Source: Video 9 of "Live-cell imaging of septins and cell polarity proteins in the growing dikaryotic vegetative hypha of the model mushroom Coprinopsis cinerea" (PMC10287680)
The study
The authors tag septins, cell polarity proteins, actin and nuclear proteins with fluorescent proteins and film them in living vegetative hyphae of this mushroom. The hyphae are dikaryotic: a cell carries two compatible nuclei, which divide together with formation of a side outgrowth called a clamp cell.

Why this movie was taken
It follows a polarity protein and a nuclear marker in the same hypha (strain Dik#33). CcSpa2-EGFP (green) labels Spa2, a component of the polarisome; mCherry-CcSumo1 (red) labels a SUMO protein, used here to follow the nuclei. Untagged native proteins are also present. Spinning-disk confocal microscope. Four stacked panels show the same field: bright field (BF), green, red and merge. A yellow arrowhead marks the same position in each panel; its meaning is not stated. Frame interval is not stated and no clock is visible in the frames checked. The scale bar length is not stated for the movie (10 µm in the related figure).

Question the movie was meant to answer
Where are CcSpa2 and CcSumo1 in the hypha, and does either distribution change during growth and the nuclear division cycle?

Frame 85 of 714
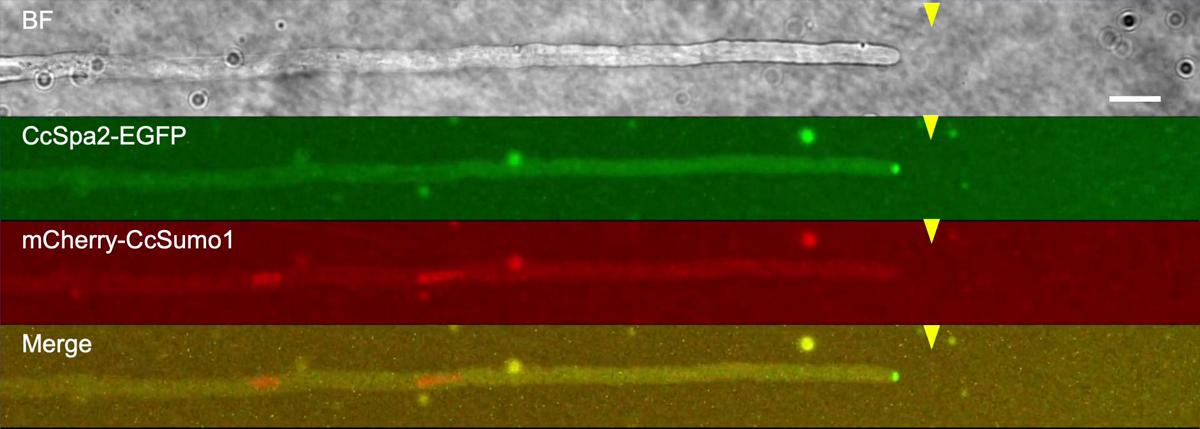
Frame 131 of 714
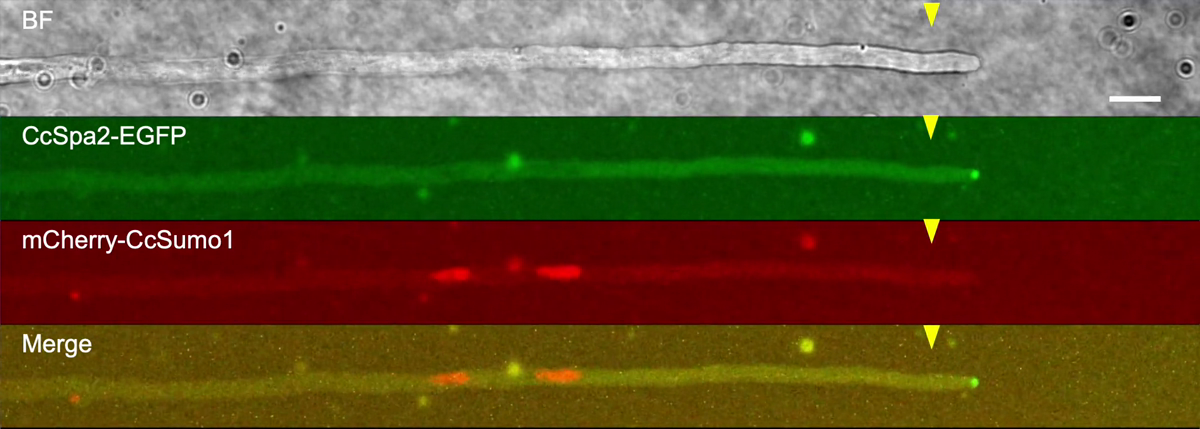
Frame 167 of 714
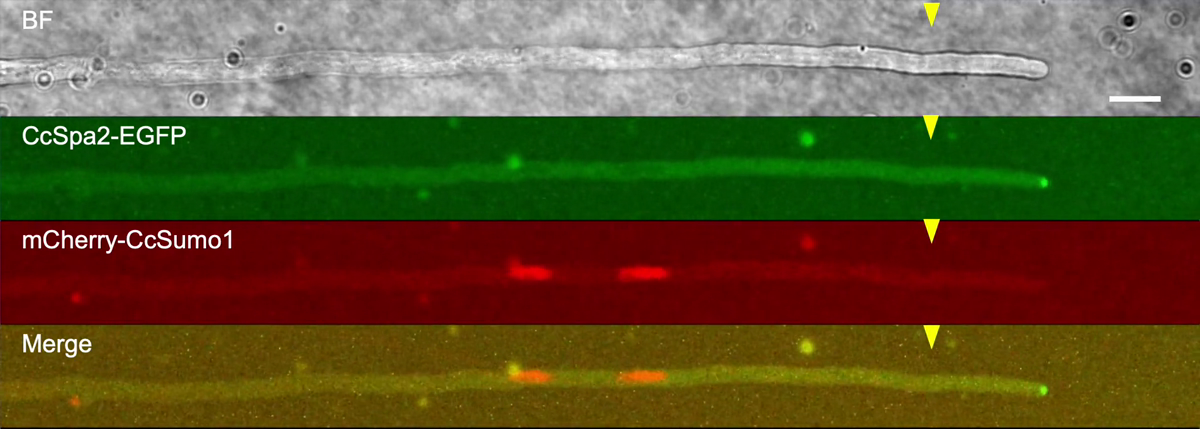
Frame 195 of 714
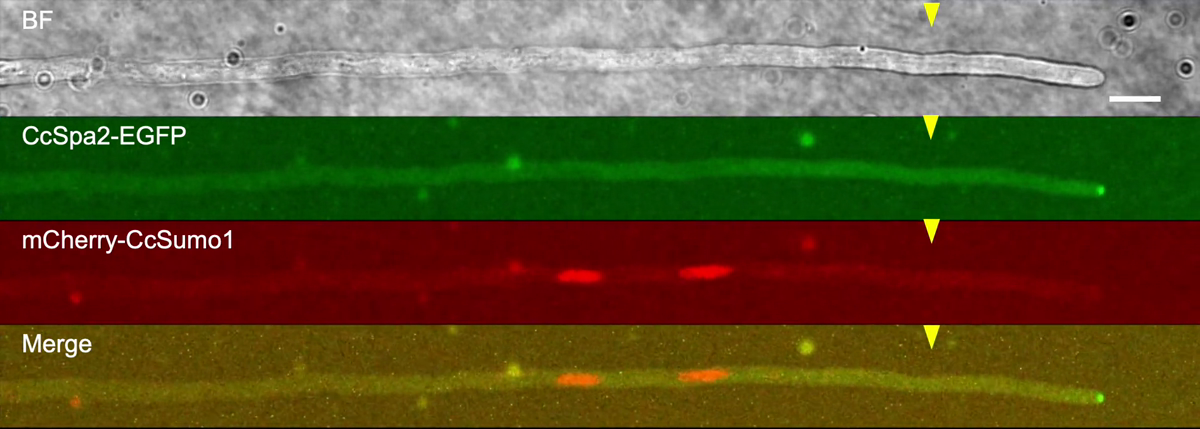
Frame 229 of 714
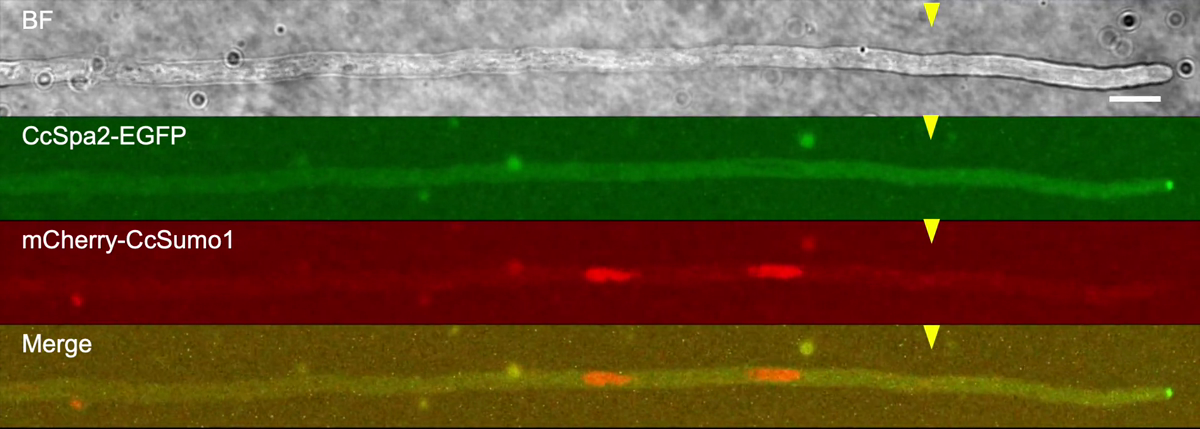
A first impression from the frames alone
Two successive clamps each keep a SUMO dot: possible delayed or failed clamp fusion in this strain. The CcSumo1 dot at the older clamp brightens as the first front nuclei regain SUMO and is still in the same place at the end. The new clamp then holds its own dot for the rest of the movie. A clamp nucleus is normally released into the subapical cell after fusion, and in this study's histone movie release takes about half an hour. Seeing retention twice in one hypha suggests a systematic delay rather than one accident. Tagged Spa2 or SUMO, extra gene copies or imaging light could impair fusion (inference). If so, the cell behind each clamp would stay monokaryotic for a long time.

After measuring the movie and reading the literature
Nuclei stay stuck in two successive clamp cells
In one filmed mushroom hypha, a nucleus-like dot stayed in each of its two clamp cells until filming stopped, over two hours in the older clamp but only 48 minutes in the newer, whereas in one hypha of another strain release took about half an hour.

When a dikaryotic hypha of Coprinopsis divides, one daughter nucleus is left in the clamp cell until the clamp fuses with the cell behind and lets it out. The first reader saw a SUMO dot persist at two successive clamps and suspected delayed or failed fusion. Fusion itself cannot be tested here: there is no DNA label, no wall stain and no second hypha of this strain.

The dots are real, in 2 of 2 clamps of this one hypha. The older lies within a bulge that bright field shows as a C-shaped clamp. It is absent above cytoplasm at the start, brightens as the two leading nuclei regain SUMO, and has no matching green signal, which argues against debris. The newer appears at the arrowhead about eleven minutes after SUMO is lost in the next division, as a free daughter regains it. Both are about 1.8 um wide and in place at the last frame, about 145 and 48 minutes after SUMO returned. The older dot keeps SUMO while the apical nuclei lose theirs, so it does not follow the apical cycle; a dying nucleus would fit this too.

Movie 11, histone H1 only, gives the single timed release: about 33 minutes. Movie 10 ends too early to add one. The older clamp is far outside this value. The newer is not clearly so: it was followed for under an hour in a more slowly growing hypha. So one of the two clamps is a strong case.

Other details are mixed. An outgrowth rises from the rear cell behind the new clamp from frame 649, which would fit an overgrown peg, but it carries no Spa2 spot, and Movie 13, another strain, has an outgrowth at an old septum. A faint SUMO body comes beside the old clamp and does not join the dot. The cell behind the new clamp shows one bright free nucleus, with weak unidentified signal elsewhere.

I found no mention of this in the paper. Its thirty-minute release comes from the H1 strain, and Fig. 3a stops as SUMO disappears. Nuclei trapped in unfused clamps are known from Cryptococcus prm1 mutants, prolonged clamp fusion from Schizophyllum mutants, and unfused clamps from an ordinary Cryptococcus cross. What is left as new is live timing in one hypha.

Tags, integration sites, light, chamber and chance are all untested as causes. The observation stands; a systematic strain defect does not follow from one hypha.

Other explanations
1) Ordinary timing, movie cut short. For: new clamp 48-59 min only, slower growth. Against: old clamp ~145 min. 0.5 for the new clamp, 0.05 for the old.
2) Debris or autofluorescence. For: small, round, immobile, unaffected by the apical mitosis. Against: absent before SUMO return, red only, inside the clamp, shifts with the hypha. 0.05.
3) Clamp fused but nucleus not moved, or nucleus dying. For: compact, dimming, walls unresolved, a SUMO body alongside without union. Against: compact shape also precedes normal release in Movie 11; dimming resembles bleaching. 0.2.
4) Imaging stress, chamber or chance. For: 20 s sampling for 2.5 h, bleaching. Against: tip growth and the next mitosis proceed. Untested.
5) Tagged Spa2 or SUMO, or random integration. For: the only film of this strain shows it. Against: native proteins present; n=1 hypha. Untested.

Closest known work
Nearest: PMC5720818 (opened). Cryptococcus prm1 mutants have unfused clamps, elongated clamp and peg, and DAPI-stained nuclei trapped in unfused clamps. Same: nucleus trapped in a clamp. Differs: other genus, mutant, fixed cells, fusion failure shown there but only inferred here. Left as new: live timing (at least ~145 min) of one clamp nucleus in a C. cinerea dikaryon, and its SUMO kept through the next apical mitosis.
PMC10287680 (source, opened): release ~30 min after trapping; no retention found.
PMC8161036 (opened): Schizophyllum dikaryons with prolonged clamp fusion and pseudoclamps. Same: delayed fusion in a mushroom. Differs: mutants; no nuclear timing in the passages read.
PMC3280970 (opened): fused and unfused clamps in an ordinary Cryptococcus amylolentus cross. Same: unfused clamps without a mutation. Differs: no nuclear timing.
Badalyan et al. on the subapical peg (source ref. 41) was not opened.

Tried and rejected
Debris: disfavoured by channel, onset and location. Frozen frames: only the title card and scattered duplicates. A first dot measurement was clipped by its window and replaced (then 12). Spa2 at the outgrowth: none in frames 641-713, and green there unchanged across onset, though the same channel shows the Spa2 spot at the clamp tip in 391-420; the outgrowth may lie out of the confocal plane, so peg or branch stays open. Union of the faint SUMO body with the old dot: not seen. Release timing in Movies 12-14: no nuclear label, not scored.

